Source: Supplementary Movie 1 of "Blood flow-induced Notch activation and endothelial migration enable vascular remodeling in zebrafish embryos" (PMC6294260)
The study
The authors image living zebrafish embryos to ask how trunk intersegmental vessels (ISVs), all arterial at first, become a network of arteries and veins. An ISV becomes anatomically venous when a sprout connects it to the posterior cardinal vein. The authors examine the roles of blood flow and Notch signaling.

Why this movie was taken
It follows the endothelial cells (ECs) lining ISVs in a Tg(flt4:mCitrine; flt1enh:tdTomato; gata1a:dsRed) embryo; no treatment is stated. Left panel, colour: venous ECs carry mCitrine (green), arterial ECs carry mCitrine plus tdTomato (red to orange), and erythrocytes carry dsRed (red). Right panel: inverted greyscale, apparently the red channel, so dark means more signal. Red arrow: arterial ISV. Green arrows: arterial ECs in a venous ISV. Orange arrows: first erythrocyte passing through venous ISVs. Trunk, probably lateral view with anterior left. The printed clock runs from 30 to 42 hours post fertilization (hpf); frame interval and scale are not given.

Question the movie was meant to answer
What happens over time to the arterial and venous ECs lining a venous ISV, compared with an arterial ISV, and how does this relate in time to blood flow?

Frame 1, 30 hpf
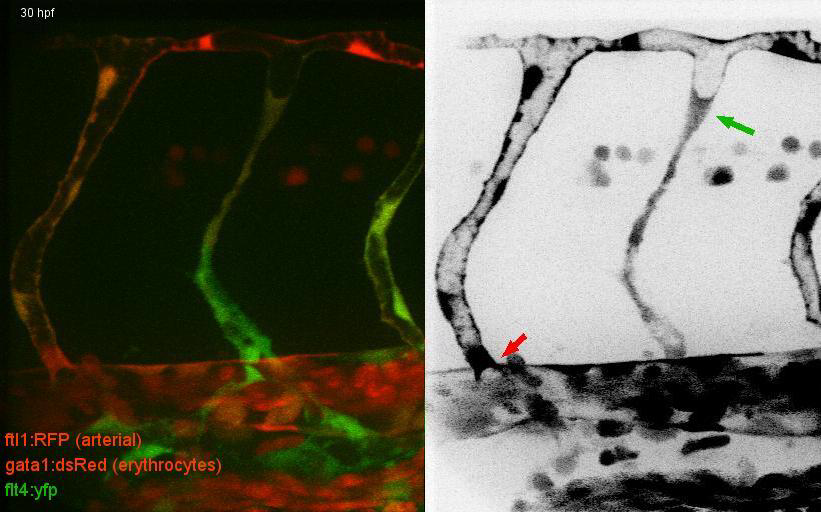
Intersegmental vessels (ISVs) carry blood between the axial vessels and the dorsal longitudinal anastomotic vessel (DLAV) along the top of the trunk. From other work, all ISVs first sprout from the dorsal aorta; later, secondary sprouts from the posterior cardinal vein join some of them, and those that lose their aortic link drain blood into the vein. That leaves a vein initially lined partly by arterial endothelial cells (ECs). The movie asks whether these cells stay, change identity or leave, and whether this happens before or after flow begins.

At 30 hpf the arterial ISV is already an open tube, with tdTomato-positive ECs lining it from aorta to DLAV. Its neighbour is a mosaic: strongly mCitrine-positive, tdTomato-poor ECs form its flared base and extend ventrally across the aorta, consistent with a venous sprout that has joined it, while ECs with weak tdTomato occupy the thinner stretch above, up to the cell marked near the DLAV. This vessel is pinched to a thread midway and holds no visible erythrocytes, so it probably carries little or no flow, although blood cells fill the aorta and vein below. Whether its base still connects to the aorta cannot be resolved here.

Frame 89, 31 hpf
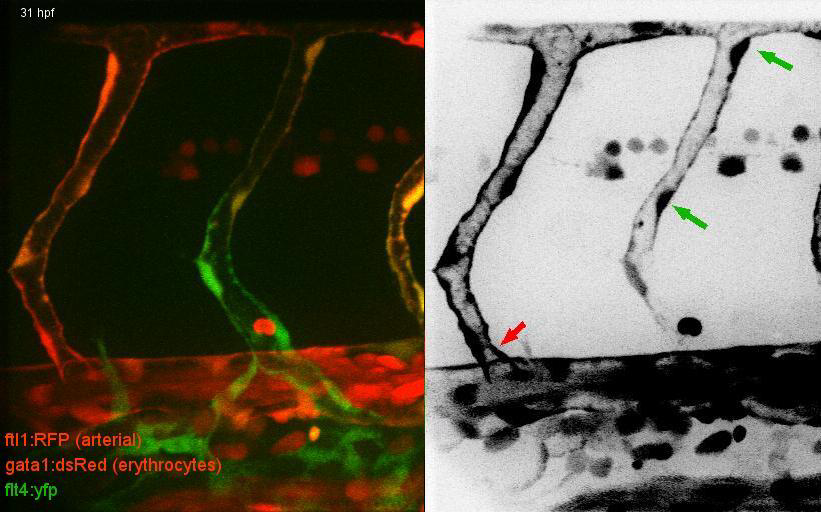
The venous ISV opens into a perfused tube within its first hour, and its two arterial ECs relate differently to blood flow. The upper one leads: within about 25 minutes it covers most of the distance to the DLAV, before any erythrocyte has crossed, so blood-cell passage did not start its climb, though plasma flow could have come first. Lumens meanwhile widen above and below the lower tdTomato-positive EC, which plugs the narrow stretch above the bend. The first erythrocyte then comes from the DLAV side, lodges against this cell for about ten minutes while the cell sags ventrally, and breaks through to the base, so drainage runs ventrally, as in a vein. Within minutes the lower EC reverses and climbs past the bend, against that direction. Release of the blockage or new shear could have set it moving, but timing alone cannot show cause. In other work, ECs of future veins already moved dorsally before joining a venous sprout (PMC6737902).

Behind them, mCitrine-rich venous ECs line the wall to above the bend. The faint tdTomato-channel wisp at the base thins, from withdrawing arterial cells or bleed-through.

The arterial ISV stays tdTomato-lined to the aorta, although one of its EC bodies also rises to the bend. A new mCitrine-positive sprout, probably venous, has risen beside its base.

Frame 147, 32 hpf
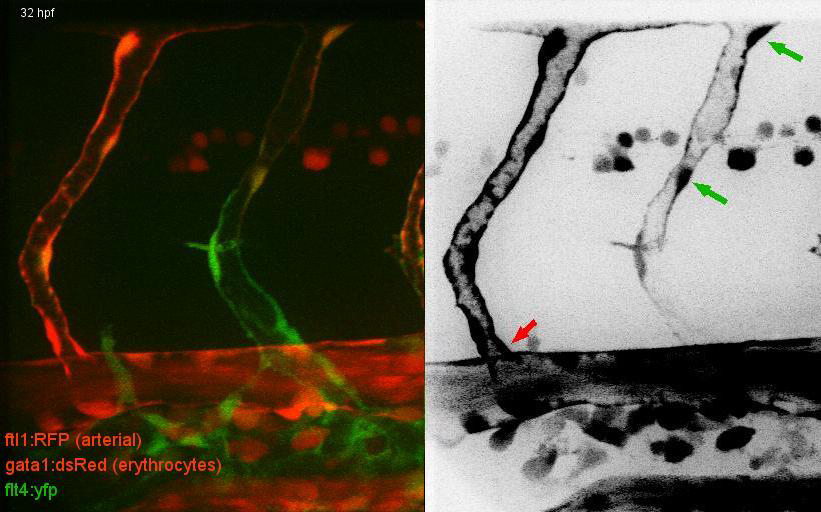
The marked lower arterial EC keeps climbing the venous ISV. Its tdTomato-rich cell body rises farther above the bend than the slight dorsal drift of the aorta and surrounding tissue, though its thin wall still reaches down to the bend. The climb is not yet special to the vein: an EC body midway up the arterial ISV rises at least as far in the same hour, so some dorsal EC movement is shared by both vessels at this stage. The upper venous-ISV cell now stretches into the DLAV, with little net climb beyond drift. The arterial-lined segment between the two marked cells has widened. Single erythrocytes occupy the venous-lined base only intermittently, so blood-cell traffic through it still seems sparse.

At the bend, mCitrine-rich venous ECs push out thin lateral processes, which lengthen and then partly shorten. These are probably exploratory filopodia, perhaps following the horizontal myoseptum as flt4-positive sprouts do in other work. The same spikes appear faintly in the tdTomato channel, strengthening the bleed-through explanation for the basal wisp.

The arterial ISV stays tdTomato-lined and rooted in the aorta; the sprout beside it hardly advances.

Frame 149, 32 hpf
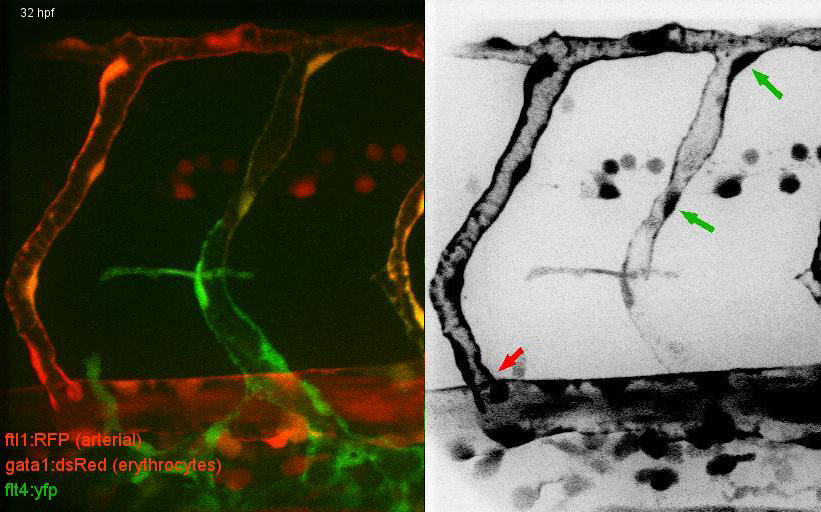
Neither the arterial ECs nor the venous-arterial boundary moves measurably in these two minutes once the field's recentring is discounted; the aorta, arterial ISV and fixed neighbouring cells all shift together. Both marked arterial ECs hold their places, the upper one at the DLAV junction.

The venous ECs at the bend now show a long mCitrine-rich process reaching roughly halfway to the arterial ISV and a shorter one pointing the other way. It cannot have grown that far in two minutes and appears exactly as the view is reset, so it most likely already existed outside the imaged depth. What can be said is that by 32 hpf a venous EC has reached out along the probable horizontal myoseptum; when it did so, and whether this is coupled to the arterial climb, cannot be read here. In other work, about half of the cells sprouting from the cardinal vein migrate to this level and become parachordal lymphangioblasts (PMC8205915), but a lymphatic fate cannot be assigned to this process.

The recentred view also shows a tdTomato-rich, tubular DLAV. No erythrocyte is clearly seen crossing the venous ISV. The arterial ISV keeps its aortic root, and the nearby venous sprout is unchanged.

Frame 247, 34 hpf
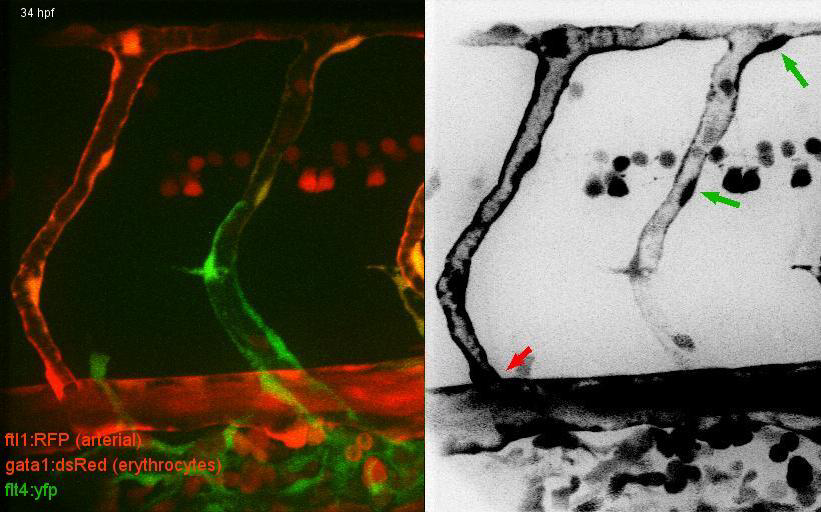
Blood now crosses the venous ISV now and then, while its arterial ECs make only small further gains. From about 33 hpf erythrocytes appear in its base, mid-vessel and upper lumen, with long empty spells between. They move too fast for images minutes apart to give a direction here, although the first crossing ran ventrally. One dsRed-positive cell near the top stays put, perhaps stalled or lying outside the vessel.

The upper marked EC slides past the junction and elongates along the DLAV. The lower one gains a little height above the bend, mostly early, then pauses although blood cells are passing. The mCitrine-rich lining also reaches higher, so venous ECs probably advance as arterial ECs give way.

The long lateral process fades from its tip to a stub over about an hour and a half, beginning before this traffic. Gradual retraction or slow loss from the imaged depth would look alike.

In the arterial ISV, a tdTomato-rich cell body near the top also seems to enter the DLAV junction, so dorsal movement may not be exclusive to the vein; the bodies below now hold position, and arterial ECs still line that vessel to its aortic root.

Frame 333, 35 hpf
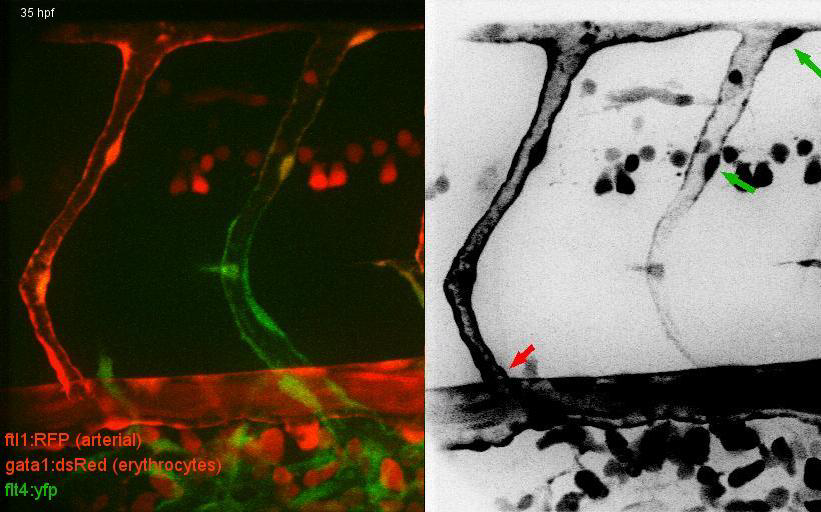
The venous ISV keeps clearing its arterial ECs upward. The lower marked cell climbs steadily away from the bend, well beyond the small tissue drift, and its tdTomato-positive wall withdraws from the stretch just above the bend. The upper cell's trailing end leaves the junction as its body compacts in the DLAV. A mCitrine-rich venous cell body in the basal segment also shifts dorsally, so venous ECs are probably following and keeping the wall lined. The bright mCitrine border itself does not rise as the signal dims, so replacement is not yet clear higher up.

Blood-cell traffic stays mostly sparse, but near 35 hpf a dense file of erythrocytes fills the venous ISV from base to top for a few minutes and then clears. The lower EC's climb is steady before and after it, so it does not depend on that burst. The immobile dsRed-positive cell near the top resembles labelled cells outside the vessels, favouring an extravascular position.

In the arterial ISV, the tdTomato-rich body at the junction flattens or disperses into the DLAV, while the cell bodies below hold position and keep their aortic root. Its lumen narrows, perhaps through wall remodelling or changing flow.

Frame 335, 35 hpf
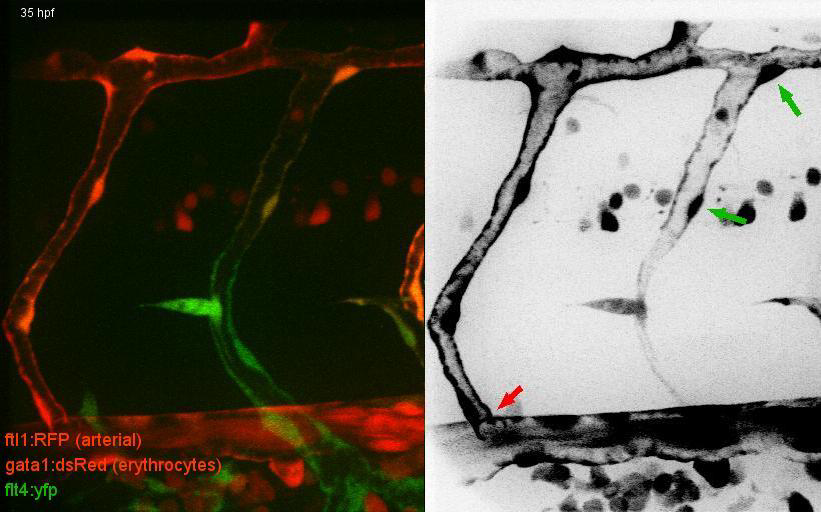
The ECs of both ISVs keep their places over these two minutes once the field's recentring is discounted: the lower marked arterial EC keeps its height above the bend, the upper one stays just beyond the DLAV junction, and the mCitrine-rich lining does not advance.

At the bend, a thick, tapering, strongly mCitrine-positive outgrowth now points toward the arterial ISV at the level of the horizontal myoseptum, where only a stub was seen before. Such a bulky process cannot form in two minutes, and it appears as the view is reset, so it was probably hidden outside the imaged depth while the signal at the bend was dimming. Its breadth suggests that much of a venous EC's body has moved in, so by 35 hpf this cell is probably leaving the ISV wall sideways, although its start cannot be timed. In other work, flt4-positive cells at the horizontal myoseptum become parachordal lymphatic precursors (PMC8205915); that fate is plausible but untested in this movie.

No new erythrocyte is evident in the venous lumen, so flow at this moment is unclear. The arterial ISV keeps its cells and aortic root.

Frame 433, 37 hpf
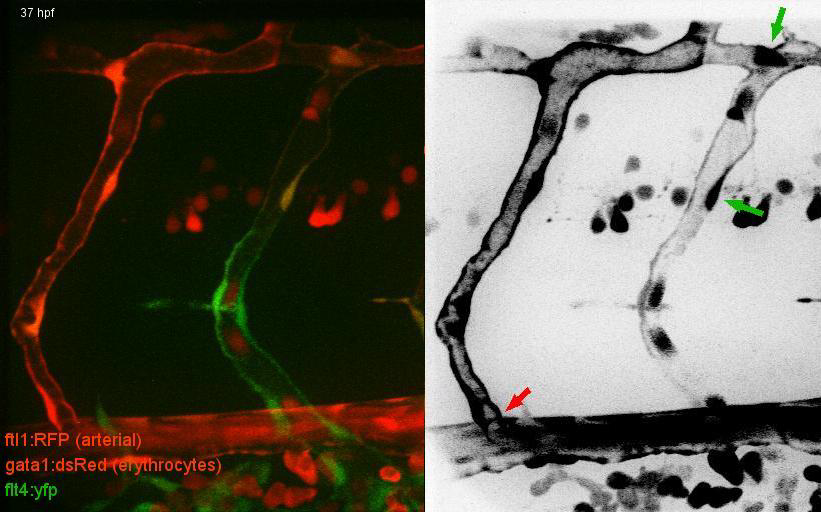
Blood traffic through the venous ISV becomes frequent: erythrocytes occupy its lower half in about a third of the images, against a tenth over the preceding hour and a half. From about 36.5 hpf several short files fill much of the vessel, with empty spells between, so perfusion is real but intermittent; direction cannot be followed at this rate.

The lower marked EC climbs slowly, a little beyond tissue drift. The upper one moves from the junction's ventral corner onto the DLAV's dorsal wall within about twenty minutes around 37 hpf, while these files are passing. Flow could therefore contribute to this shift, but the coincidence does not show that it does.

The lateral venous outgrowth first stretches toward the arterial ISV. Its signal later falls, partly in abrupt steps, yet a faint thread still spans most of its length, so the cell is more likely leaving the imaged depth than retracting. Meanwhile mCitrine-rich lining strengthens just above the bend, so other venous ECs probably follow the departing arterial cells. A brief process on the opposite side of the bend also comes and goes.

The arterial ISV keeps its tdTomato-positive lining and aortic root.

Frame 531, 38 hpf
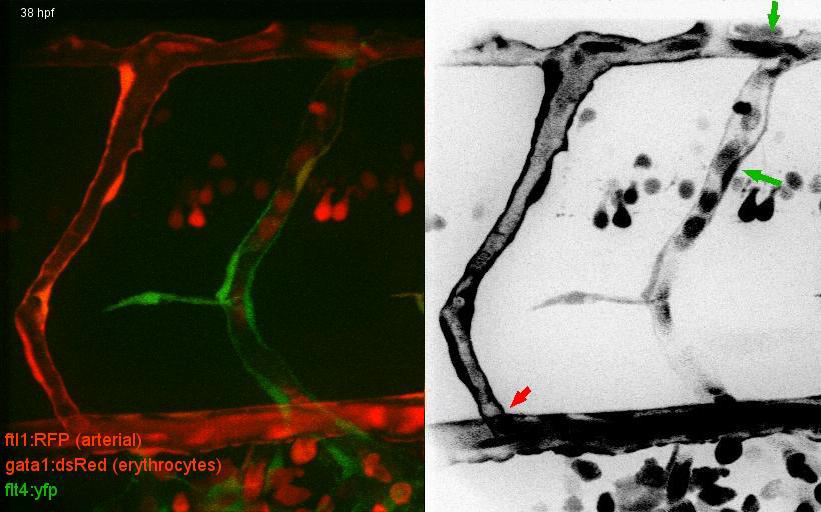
A venous EC has now moved sideways off the ISV, placing its cell body well away from the bend along the horizontal myoseptum while a thin stalk still tethers it to the wall. The body comes into view there abruptly early in the interval, so it probably travelled while outside the imaged depth and its arrival cannot be timed. It then persists, which supports lateral migration; lymphatic fate remains untested.

Blood traffic through the venous ISV becomes more sustained: erythrocytes are present in nearly half of the images and arrive in packed files, at times filling most of the vessel. Around 38 hpf, while several such files pass, the lower arterial EC elongates and surges dorsally, then slips part of the way back, leaving a modest net climb beyond tissue drift. Flow may have stretched or stimulated it, but equally dense files earlier bring no such surge.

The upper EC stays compact at the DLAV until late, then appears flattened along it, though passing erythrocytes obscure its outline. A mCitrine-positive patch at the junction lasts only a few minutes, so it does not show venous wall reaching the top.

The arterial ISV keeps its tdTomato-positive lining and aortic root.

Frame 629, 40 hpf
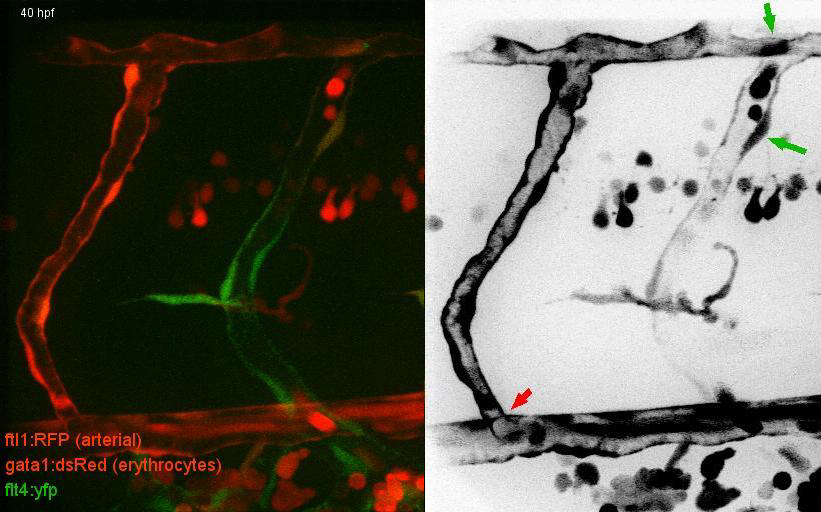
The arterial EC still in the venous ISV climbs steadily toward the DLAV, covering roughly a third of its remaining path while aorta and DLAV barely move. It advances both when erythrocyte files fill the lumen and when few are visible, so its pace does not track blood-cell traffic. Behind it, the wall is thin and mCitrine-positive with little tdTomato, consistent with venous ECs lining the vacated stretch. The upper EC now sits compact within the DLAV.

A different cell type has also arrived. A strongly red-channel-positive, mCitrine-poor cell rises from beside the aorta, reaches the bend by 39 hpf and keeps reshaping its branches. This is too fast and changeable for vessel sprouting; it is probably a macrophage carrying dsRed from ingested erythrocytes, though an autofluorescent pigment cell is possible. It touches or overlaps the bend as the lateral venous cell's body shifts back toward it, but causation is unproven.

The arterial ISV keeps its tdTomato-positive lining and aortic root.

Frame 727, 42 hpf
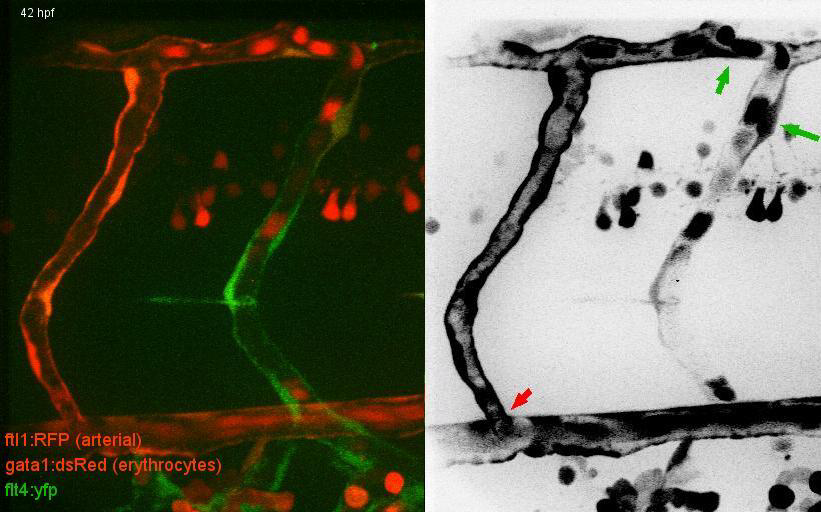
The upper arterial EC now moves along the DLAV toward the arterial ISV, starting gradually near 41 hpf, moving fastest shortly before 42 hpf and covering about a quarter of the way. The lower one gains only a little height and remains inside the venous ISV at 42 hpf. Below it, tdTomato-poor, mCitrine-positive walls enclose an open tube, so the vein is now largely, but not completely, venous-lined. Erythrocytes pass through it in well over half of the images, before and during the upper EC's shift, so flow could contribute but no change in traffic marks its start. The lower EC pauses under the same traffic. Blood cells at the base come and go within minutes, as expected for cells draining or queuing there.

The branched cell leaves the bend and moves off within about half an hour, supporting a macrophage. mCitrine now concentrates at the bend and only a thin lateral process remains. This change comes partly in one step as the whole image brightens, so the venous EC's body, already shifting that way, probably returned to the wall, but the return cannot be timed.

The arterial ISV keeps its tdTomato-positive lining and aortic root, so extensive clearance of arterial ECs occurs only in the vein here.

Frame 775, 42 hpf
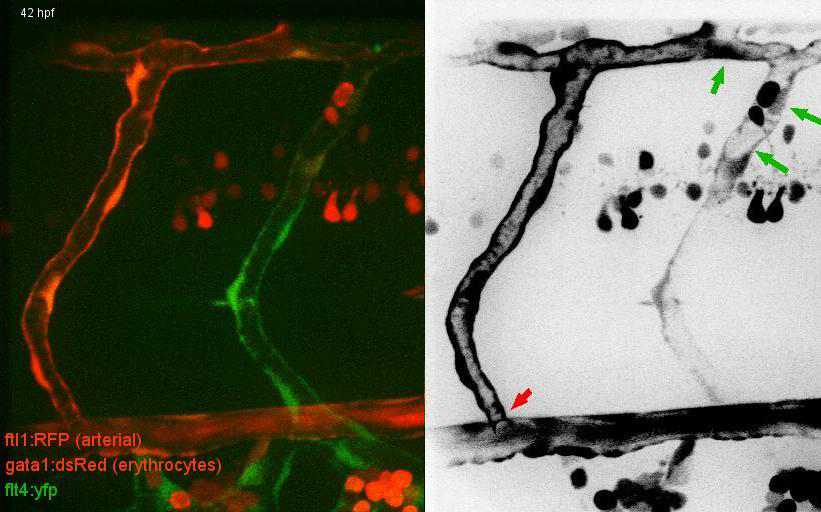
The lower arterial EC in the venous ISV has probably divided, so exit by migration is being partly offset by proliferation. Its tdTomato-positive body elongates and, within about eight minutes, a clear cleft separates two bodies. Without a nuclear marker, two previously overlapping cells remain possible. The bodies close up again and then part: the upper one spreads thinly along the wall toward the DLAV, while the lower one slips ventrally by about a tenth of the vessel's height. The pair therefore spreads out and does not climb together, and the leading EC holds its place in the DLAV.

Blood cells disappear from the venous-lined segment as the split begins and stay absent for the remaining forty minutes, although they still pass through the nearby DLAV. The dividing cells narrow the lumen at this time, so they probably obstructed flow locally. The lumen later reopens and an erythrocyte reappears above them at the end. The round dsRed-positive cell beside them has held its place for hours, so it is not an erythrocyte trapped by this event.

At the bend, the lateral process shortens to a stub, consistent with the venous EC's return to the wall. The arterial ISV keeps its tdTomato-positive lining and aortic root.

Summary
Arterial and venous ISVs link the axial vessels to the DLAV. At 30 hpf the venous ISV is a mosaic: flt4:mCitrine-rich, tdTomato-poor venous ECs line its base, while tdTomato-positive arterial ECs line its pinched middle and top. The upper arterial EC nears the DLAV before the first erythrocyte passes. That erythrocyte runs ventrally, is held about ten minutes against the lower arterial EC, then breaks through; within minutes the lower EC starts to climb. It rises in bursts and pauses, most steadily from 38 to 40 hpf, and apparently becomes two cells near 42 hpf. The upper EC enters the DLAV by about 37 hpf and moves along it toward the arterial ISV by 42 hpf. mCitrine-positive, tdTomato-poor walls line the vacated stretch, probably venous ECs that advanced from below. Erythrocyte traffic is sparse at first, with a brief dense file near 35 hpf, and frequent from about 36 to 42 hpf. In the arterial ISV, EC bodies also rise during the first two hours, then largely hold position, and the tdTomato-positive lining keeps its aortic root.

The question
Arterial ECs progressively leave the venous ISV dorsally while venous ECs come to line most of it; the arterial ISV stays arterial, apart from one cell that may enter the DLAV. One vessel shows this, and clearance is incomplete at 42 hpf. The timing differs between cells. The upper EC moves before visible erythrocyte passage, so erythrocytes did not start it, though plasma flow could have; the lower EC begins its climb within minutes of the first passage, which fits a trigger by flow or by release of the blocked lumen but does not prove one. Later climbing does not follow erythrocyte density in any simple way. The first erythrocyte's path makes the migration opposite to flow at that moment; later direction cannot be followed at about one image per minute or slower. In other work, ECs of future veins moved dorsally even before joining a venous sprout, and Notch state biased this (PMC6737902), which could explain the early upper EC. Causation and Notch's role are untested here.

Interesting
A venous EC extends from the bend along the horizontal myoseptum, has its body well away by 37–38 hpf, then leaves only a stub by 42 hpf. It may be a parachordal lymphatic precursor (PMC8205915) that reversed after a branched, probably macrophage-like cell touched it. Several sudden appearances and losses coincide with changes of view or imaging, so its timing is uncertain; the return is probable, the cause speculative. Deeper stacks, nuclear tracking, Prox1 staining and macrophage ablation would test this.

Two tdTomato-positive bodies replace one in the venous ISV near 42 hpf, and erythrocytes then vanish from the segment below for forty minutes while still passing in the DLAV. Division may delay arterial clearance and locally obstruct flow. Confidence is moderate; a nuclear reporter with fast plasma-tracer imaging would distinguish division from overlapping cells and measure obstruction.

Red-channel-positive cells stay in a row between the ISVs, and some become flask-shaped by 38 hpf. They are probably spinal neurons, which express flt1 in other work (PMC5234075), rather than trapped erythrocytes. Confidence is moderate; single-transgene embryos and a neuronal marker would settle this.

